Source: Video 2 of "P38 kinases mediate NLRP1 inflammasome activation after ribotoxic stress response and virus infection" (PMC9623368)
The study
The authors ask which stress signals make the human inflammasome sensor NLRP1 assemble inflammasomes, and through which signalling steps, using reporter cell lines including immortalised human N/TERT-1 keratinocytes.

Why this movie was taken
It is one of four matching live recordings (DMSO control, talabostat, anisomycin, lactimidomycin). Here the cells received 30 µM talabostat, an inhibitor of the peptidase DPP9. Green is C1C-EGFP, the caspase-1 CARD fused to EGFP; it is diffuse in resting cells and is recruited to ASC specks, one bright spot per cell, where an inflammasome assembles. Red is propidium iodide, a dye that enters cells whose plasma membrane is permeable. Grey is phase contrast. Single panel, wide-field, 20x objective, one image every 20 min for 20 h; the printed clock is hh:mm. No scale bar is visible. The caption does not mention a caspase-1 inhibitor.

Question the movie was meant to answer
Over 20 h with talabostat, does the green reporter change its distribution, do cells take up the red dye, and if so in how many cells and when?

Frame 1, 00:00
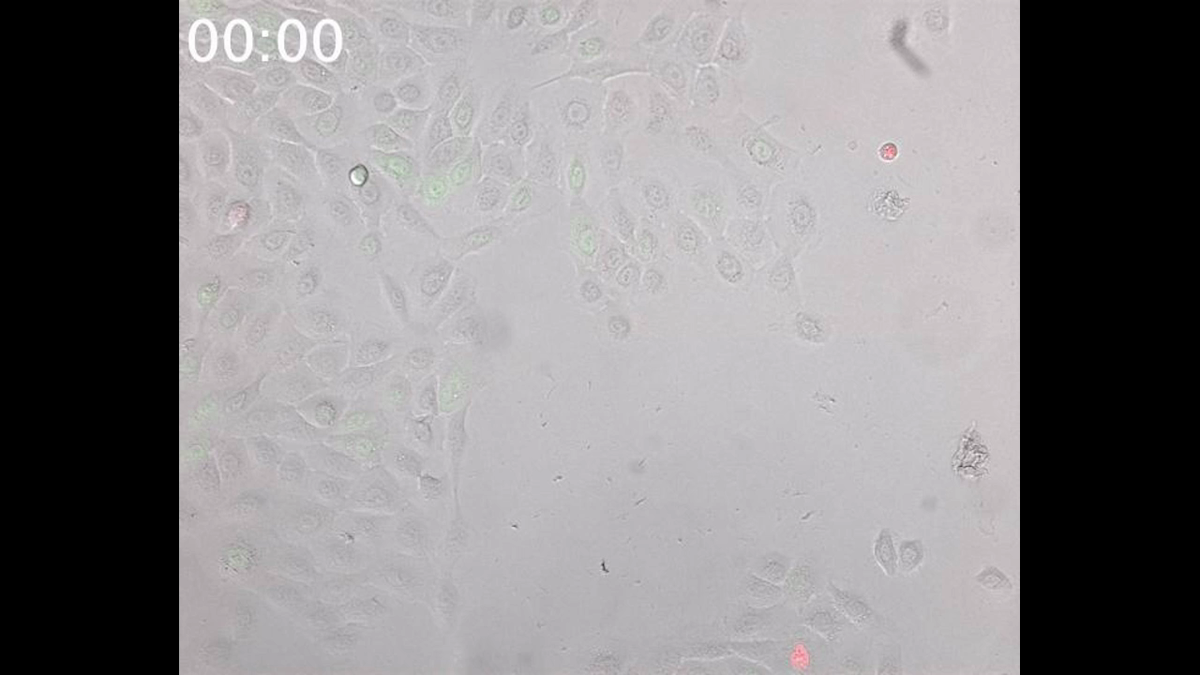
These human cells, probably the N/TERT-1 keratinocytes, carry a reporter for inflammasome assembly. From other work, NLRP1 cuts itself into two fragments that stay associated, and DPP9 helps hold the freed C-terminal UPA-CARD fragment in check. When talabostat blocks DPP9, that restraint weakens, and C-terminal fragments released as the proteasome degrades the N-terminal part can cluster and seed ASC. ASC then gathers caspase-1 into a speck. Active caspase-1 matures IL-1β and cleaves gasdermin D, whose pores permeabilise the membrane and lead to lytic death. C1C-EGFP should report the speck, and propidium iodide the loss of membrane integrity, so the movie can test whether one precedes the other in the same cell.

At the start, the population looks largely resting. Most cells are flat and attached, with clear nuclei, in sheets bordering open substrate. C1C-EGFP is visible in only a minority, probably because expression varies, so a cell without visible signal cannot be scored for specks. Where visible, it is spread through the cell, mottled in places, with no clear case of collapse into one dominant spot. About three cells already hold propidium iodide, one of them rounded and isolated; this is probably background death, too early to credit to talabostat.

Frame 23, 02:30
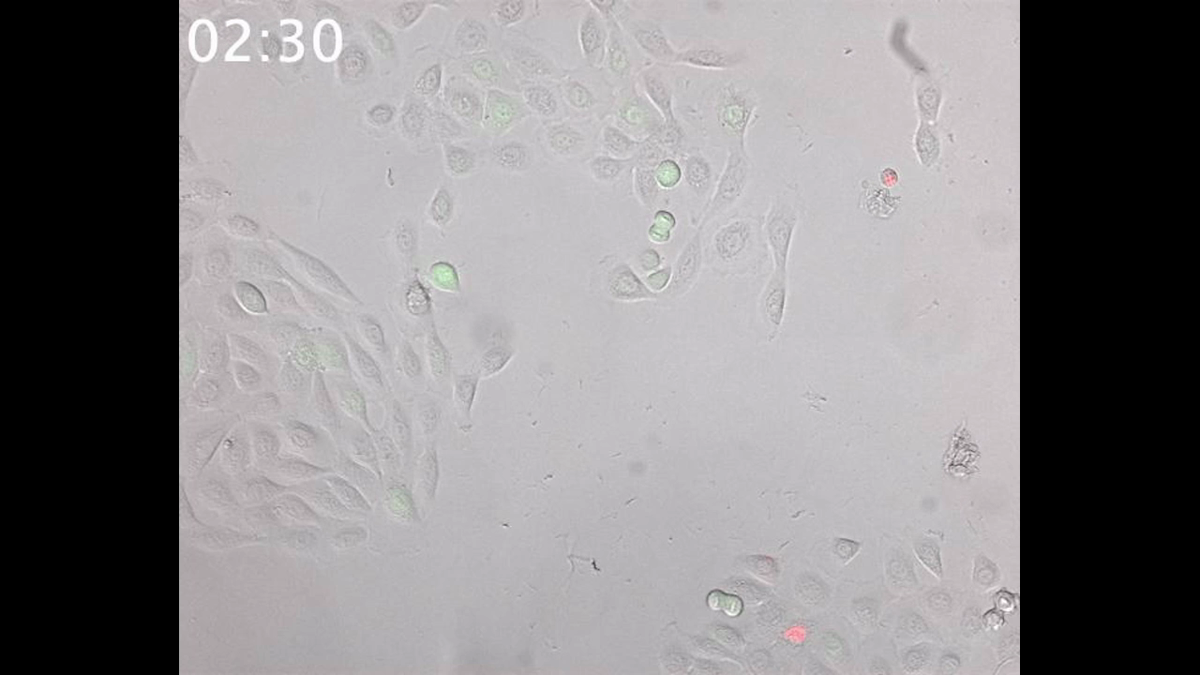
Most of the population is still behaving as healthy keratinocytes: two and a half hours with talabostat have produced no clear inflammasome assembly. The cells migrate quickly, and the sheet pulls apart into separate groups as elongated cells lead into open substrate. They also divide: one cell rounds up at the edge of the left-hand sheet, becomes two, and both daughters flatten again by about 02:30. Newly paired round cells elsewhere are probably also in division, so rounding alone should not be read as death here.

C1C-EGFP looks brighter in several rounded cells, but it fills the cell body instead of collapsing into a speck; a thicker cell simply stacks more reporter in wide-field. Propidium iodide persists in two of the original cells, the third leaves the view, and one more cell near the lower group shows only weak signal. This delay probably means that not enough free UPA-CARD has accumulated to seed ASC, although low-expressing cells could hide early specks.

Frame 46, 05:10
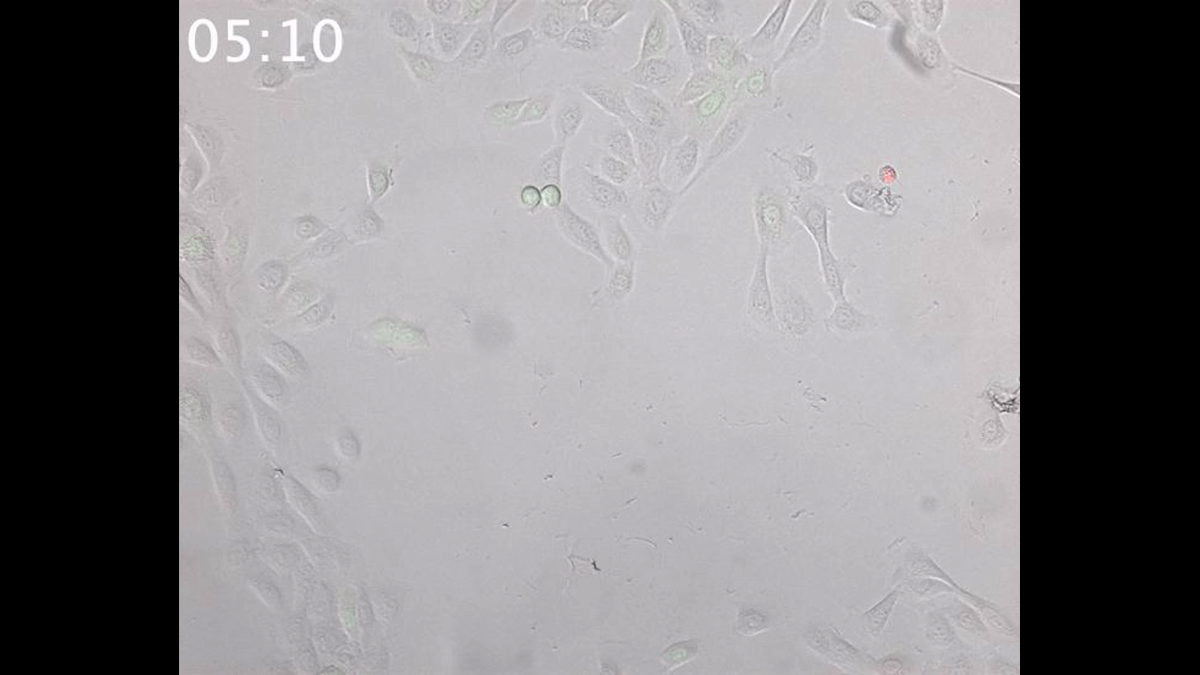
Five hours into talabostat, the keratinocytes are still cycling and migrating, with no clear inflammasome assembly. The brightest reporter cell beside the left sheet rounds up by 03:30, is two cells at 03:50, and its daughters are flattening by 04:10. C1C-EGFP concentrates with rounding and dims again as they spread, supporting the earlier reading that thickness, not recruitment to ASC, makes round cells bright. Other rounded cells also divide, including a lone one seen at 04:40 that gives two small flat cells by 05:10. The new round pair below the upper group, with reporter filling both cells, is probably another division.

No new cell takes up propidium iodide strongly. The isolated dead cell stays stained, while the bright one in the lower group moves out of view, so fewer stained cells does not mean recovery. Blocking DPP9 is therefore not promptly lethal here; free UPA-CARD has probably not yet reached the threshold for seeding ASC in visibly expressing cells.

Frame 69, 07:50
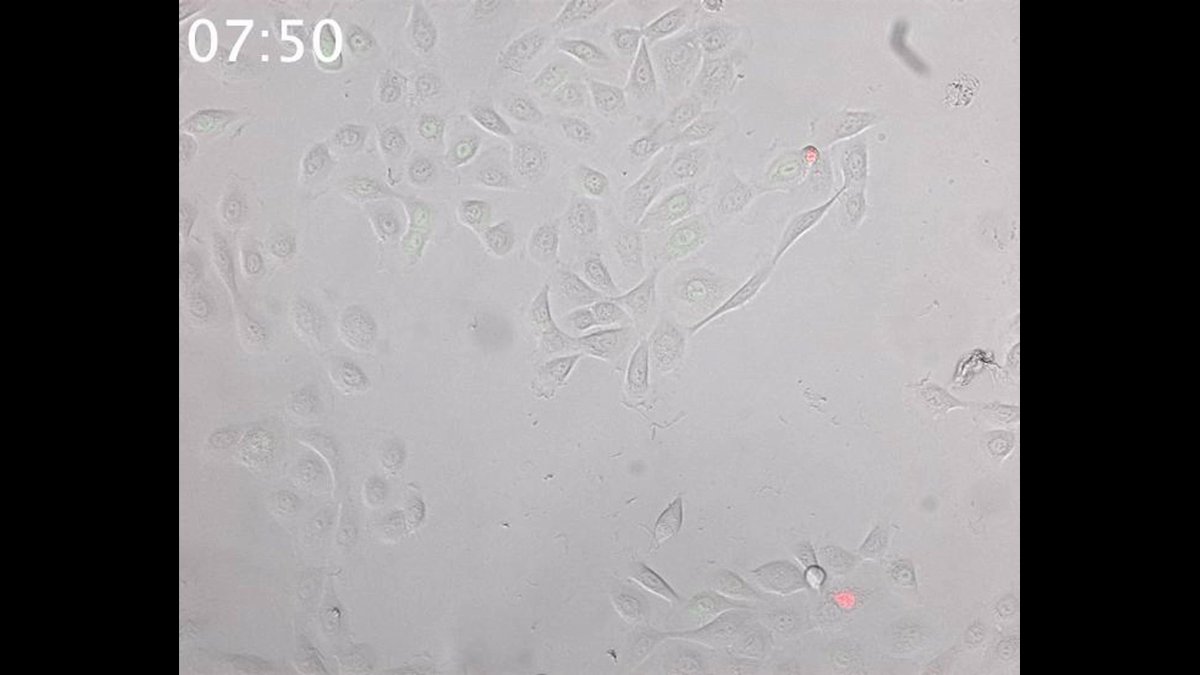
Nearly eight hours into talabostat, most keratinocytes still migrate and complete mitosis, with no clear commitment to inflammasome assembly. The reporter-filled pair from 05:10 flattens and dims by 06:10, confirming division. A round cell at the leading tip of the upper group at 07:00 is a pair by 07:20 and has flattened into two small daughters by 07:50. In the lower group, another round cell is a pair by 06:50, both daughters bleb until about 07:10, and one then flattens while its sister stays compact to 07:50. C1C-EGFP stays spread through the expressing cells, without a convincing single speck.

A strong propidium iodide signal reappears below this pair by 06:40 and stays beside the same neighbours to 07:50. Because it enters from outside the view, the moment of permeabilisation was missed; it may be the stained cell lost earlier, so it is not evidence of new, talabostat-driven death. The formerly isolated dead cell now sits against a reporter-positive neighbour as migrating cells reach it and probably drag it along. That neighbour excludes the dye and keeps diffuse reporter. If free UPA-CARD is accumulating, it has probably not crossed the threshold for ASC seeding in visible expressers.

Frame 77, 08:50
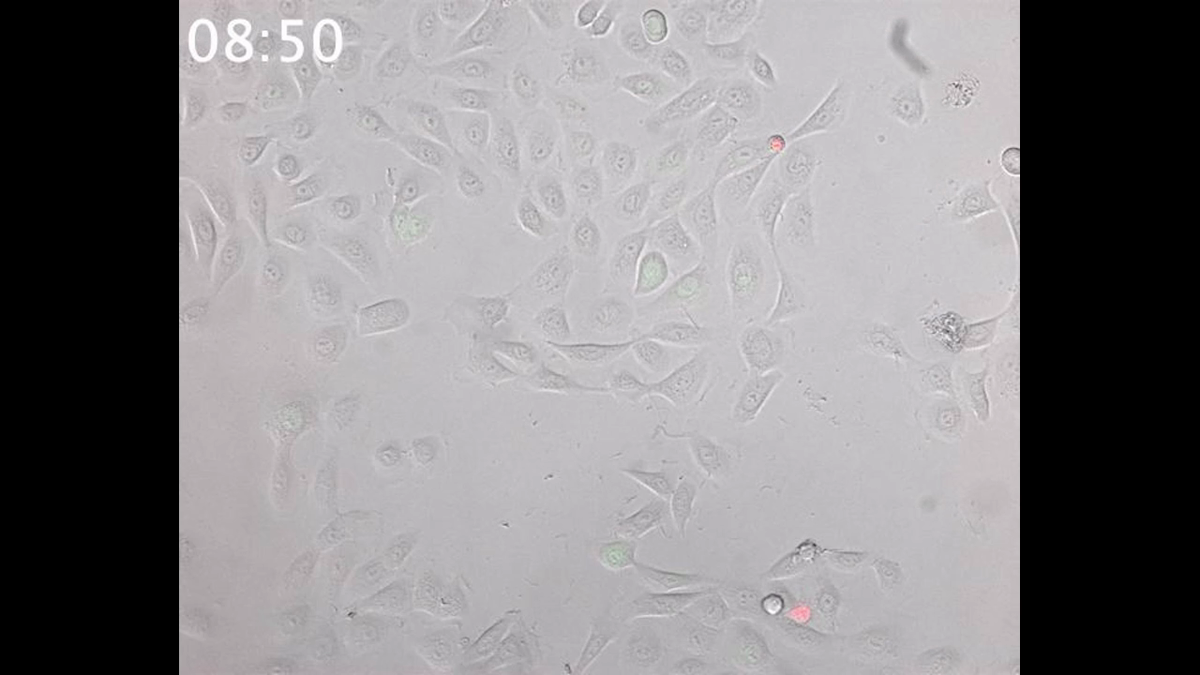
Inflammasome assembly is still not evident almost nine hours into talabostat, and the keratinocytes keep dividing. The spindle-shaped cell in the gap between the groups is round by 08:00, a pair by 08:20, and its daughters are spreading by 08:40, so mitotic entry and cytokinesis remain brisk. A larger round cell in the lower group also divides by 08:10. C1C-EGFP fills a newly rounded cell at the upper edge and a thick cell in the upper group without collapsing into one speck.

Blebbing here mostly belongs to the end of division. One daughter of the lower-group cell blebs at 08:30 and looks crumpled at 08:50 while its sister flattens, and two cells at the upper edge bleb at 08:40 and are a smooth pair at 08:50. The compact cell beside the lower daughters is less settled: it is itself a daughter of the division at 06:50, but it blebs again at 08:00 and has still not respread, so delayed spreading or early apoptosis is possible. None of these cells stains with propidium iodide, so their membranes still exclude the dye, and without visible reporter pyroptosis cannot be assigned. The two strongly stained cells are the same as before.

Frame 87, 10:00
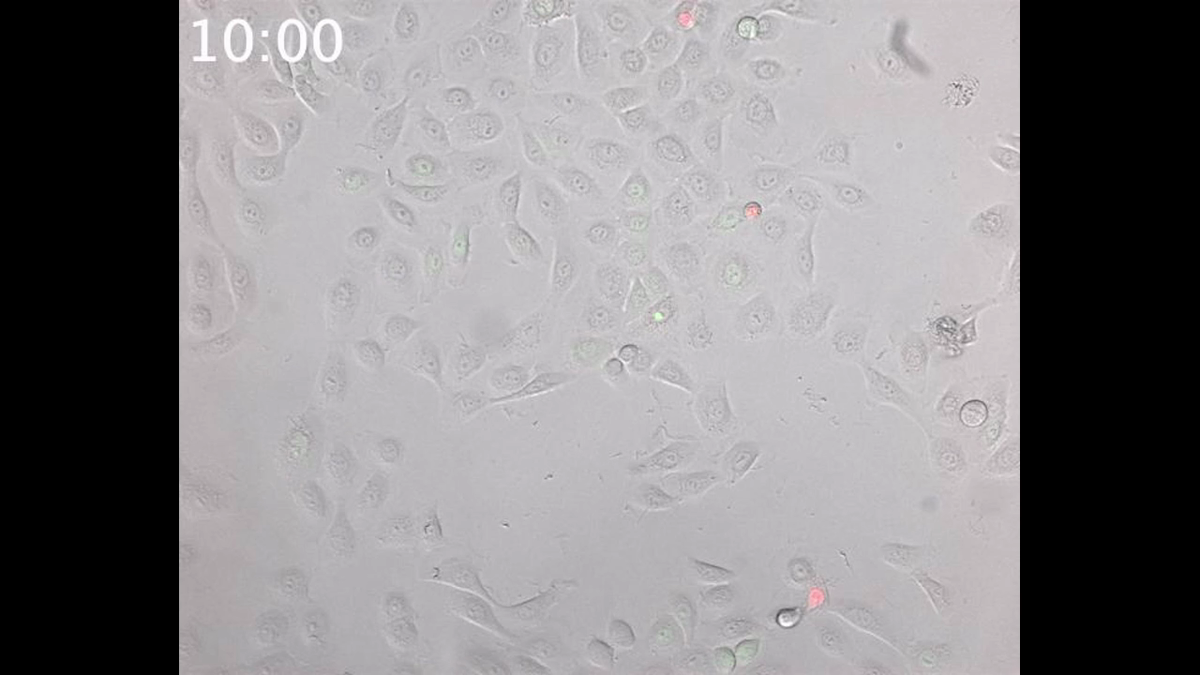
The first convincing inflammasome assembly appears, nine and a half hours into talabostat, in a flat, non-dividing expresser of the upper group. Its thicker reporter-positive neighbour rounds by 09:00 and divides by 09:20, but both daughters stay separate from it and keep diffuse reporter as they flatten. The undivided cell beside them gathers C1C-EGFP into a spot by 09:30, and by 09:40 the spot is intense while the diffuse signal around it has drained away, as expected when the caspase-1 CARD is recruited to an ASC speck. The spot persists at 10:00. This cell still excludes propidium iodide, so assembly precedes any detectable permeabilisation; gasdermin D pores have probably not yet opened enough.

A newly visible propidium iodide-positive cell appears at the upper edge by 09:20, but its onset and any preceding speck were missed. Most cells remain healthy: several others divide, including two reporter-positive cells. The crumpled daughter suspected of early death has flattened by 09:00, favouring late cytokinesis; its compact neighbour stays round, blebs at 09:10 and excludes the dye, so apoptosis remains possible.

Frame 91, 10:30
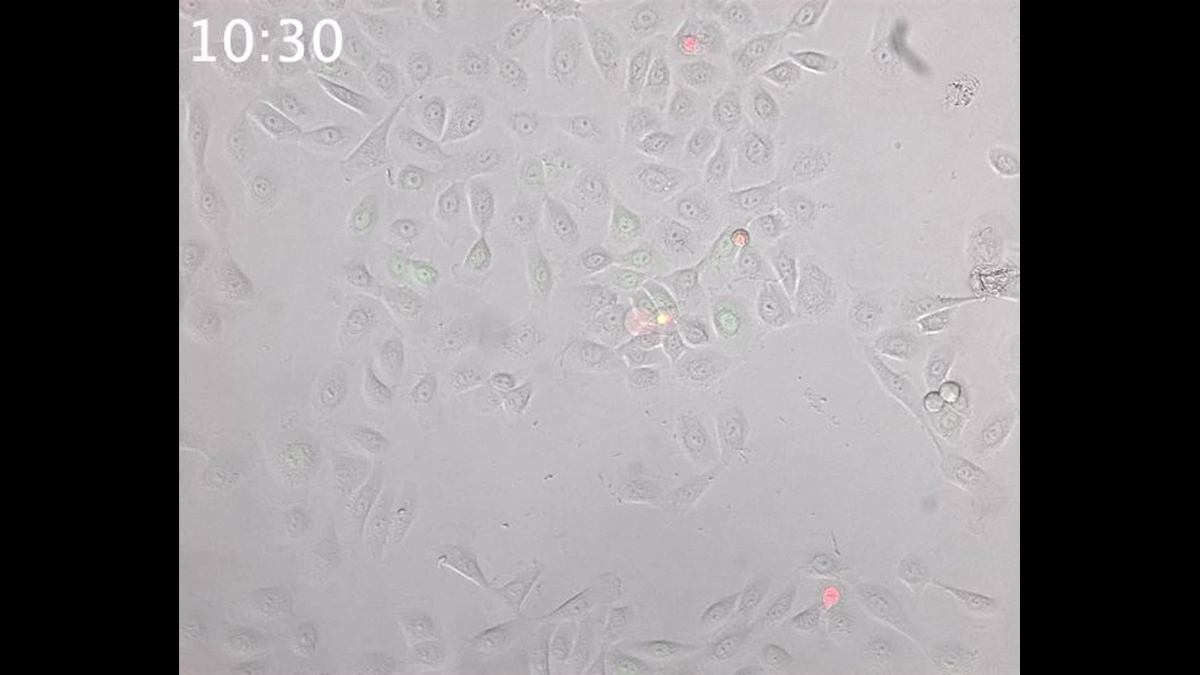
The speck-bearing cell now loses its membrane barrier, giving the first speck-to-permeabilisation sequence captured in one place. It excluded propidium iodide at 10:00, takes it up by 10:10 and is a pale, swollen, stained body by 10:30, with the C1C-EGFP spot persisting at its side and overlapping the dye. With the speck first seen at 09:30, the delay is about 40 minutes. Swelling after assembly fits pyroptosis, probably through caspase-1 and gasdermin D pores, although neither is measured here. Nearby reporter-positive cells, including the two daughters born beside it, stay diffuse and unstained, so death has not visibly spread; neighbours crowd around the dying cell, perhaps closing the sheet beneath it.

Elsewhere the keratinocytes still proliferate: the large round cell in the right-hand group blebs as it divides at 10:10 and is a dye-free pair by 10:20. The compact cell suspected of apoptosis respreads by 10:30, weakening that reading.

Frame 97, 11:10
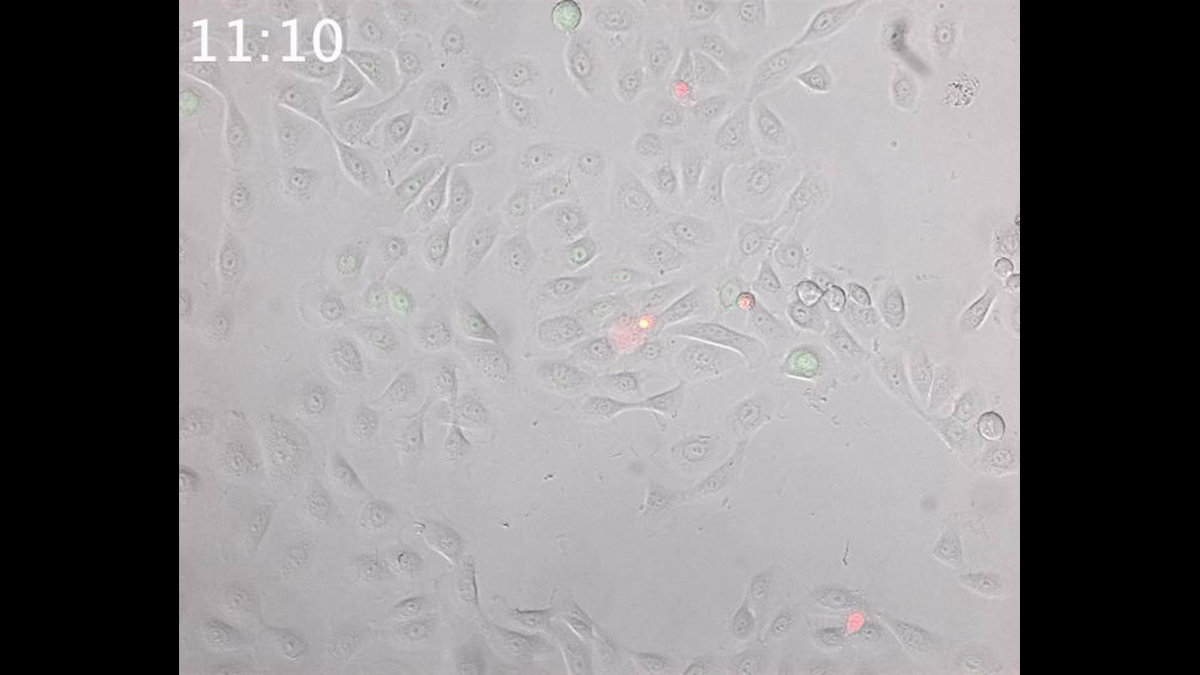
Inflammasome assembly remains a rare, single-cell event: eleven hours into talabostat, no second cell has visibly formed a speck or newly taken up propidium iodide. In the dead speck-bearing cell, the C1C-EGFP spot is still compact at 11:10, about 100 minutes after it appeared and an hour after dye entry. That persistence fits a stable ASC polymer that outlasts the cell. The swollen stained body becomes less round and more irregular, probably as it deflates and neighbours press against it; one neighbour stretches into a long spindle alongside.

Visible expressers nearby stay alive with diffuse reporter. The bright one at the sheet edge moves into open substrate behind a broad leading edge, so expression alone does not commit a cell to assembly. Division also continues: a large flat cell at the sheet margin is rounding by 10:40, stays round to 11:00 and is a dye-free pair by 11:10. A round, reporter-filled cell at the upper edge from 11:00 is probably mitotic too. NLRP1 activation probably crosses the threshold asynchronously, cell by cell.

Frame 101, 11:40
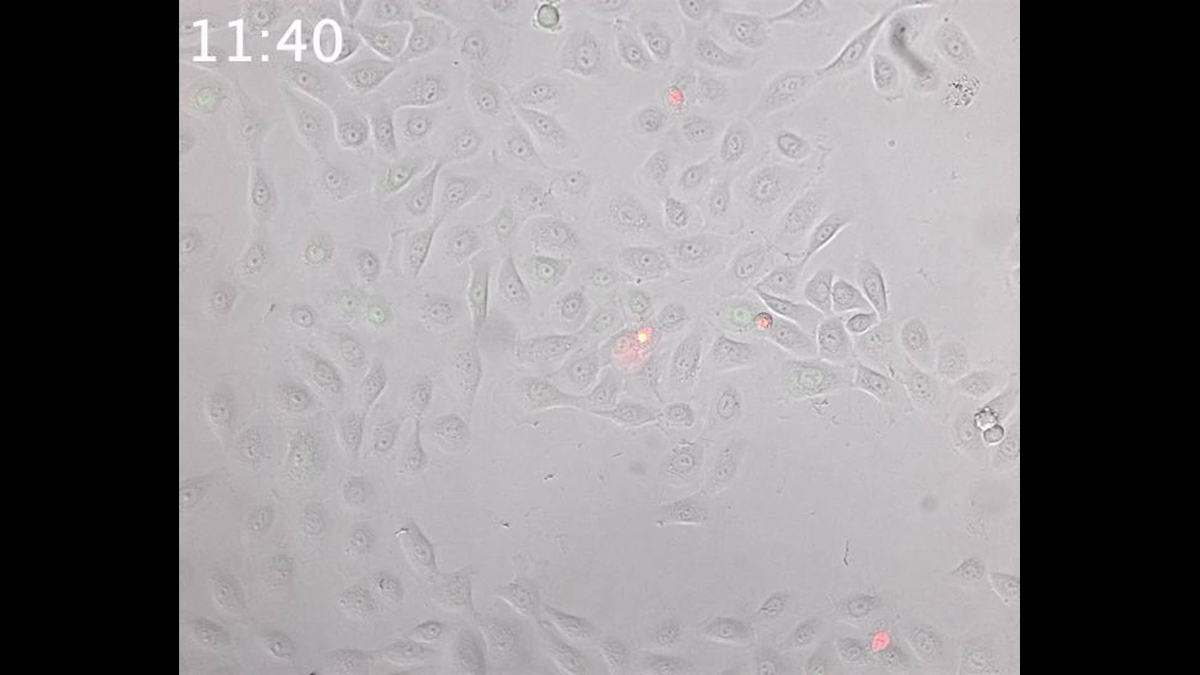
Commitment to inflammasome assembly remains rare: no second convincing speck and no new propidium iodide uptake appear by 11:40. In the dead cell the C1C-EGFP spot is still compact two hours after it formed and 90 minutes after dye entry, while the surrounding keratinocytes, several with diffuse reporter, crowd against the body and still exclude dye. One assembled inflammasome has therefore not visibly triggered others nearby.

The pair of daughters at the right-hand group's margin flattens by 11:30. The bright expresser at the sheet edge spreads thin and its reporter dims, again pointing to thickness rather than recruitment.

Two cells are less settled. A large round cell farther out in that group becomes two bodies by 11:30, one still blebbing at 11:40; this is probably cytokinesis, though death is not excluded. The reporter-filled round cell at the upper edge becomes smaller and darker by 11:30, without a speck or dye: either one daughter with its sister out of view, or early shrinkage, so calling it mitotic is less secure.

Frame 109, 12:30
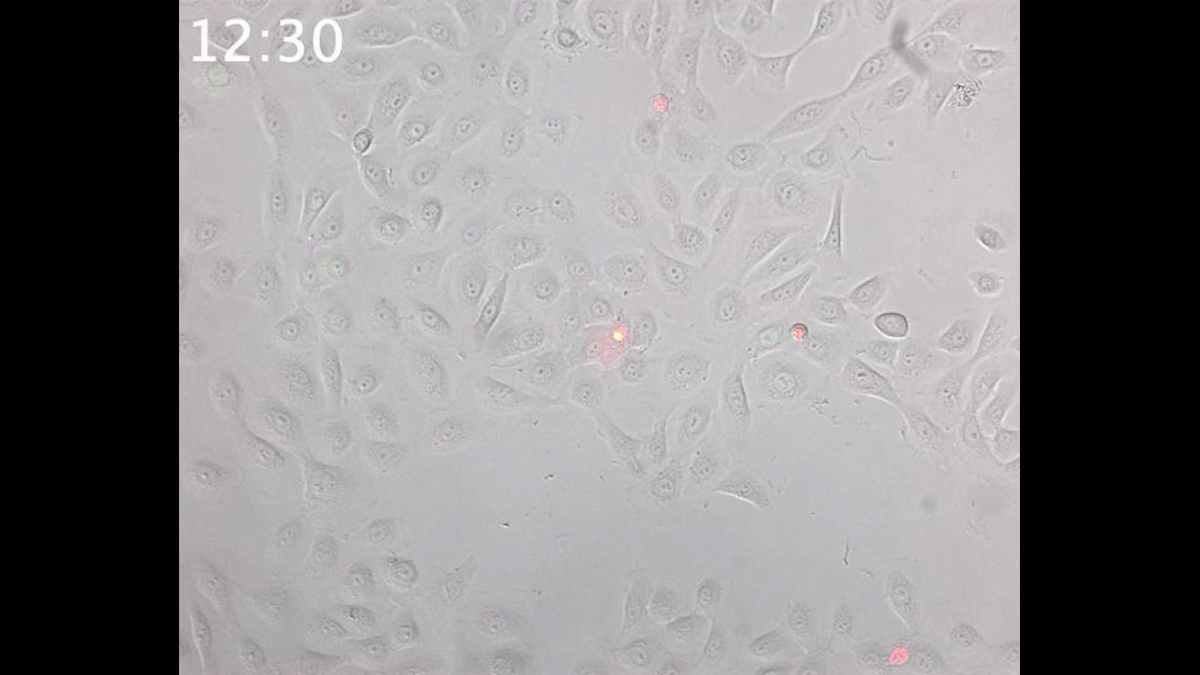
Inflammasome assembly stays confined to one cell: by 12:30 no second convincing speck and no strong new propidium iodide uptake have appeared. In the dead cell, the C1C-EGFP spot is still compact three hours after it formed, while the stained body around it looks paler and irregular, probably as leaked contents disperse and the corpse collapses. Neighbouring expressers elongate and contract as they migrate, but their reporter stays diffuse and they exclude dye.

The uncertain cells now look viable. The blebbing pair at the right-hand group's margin spreads out, confirming cytokinesis. The shrunken upper-edge cell blebs at 11:50 but is partly respread by 12:20–12:30 and dye-free, arguing against early death. The older dead cell beside its reporter-positive neighbour shifts away from the speck-bearing corpse together with that neighbour, supporting dragging.

Division continues: a lone round cell in open substrate becomes a pair by 12:10 and flattens by 12:30. Two newly rounded, dye-free cells are probably mitotic, though the smaller, in the upper-left sheet, could be shrinking.

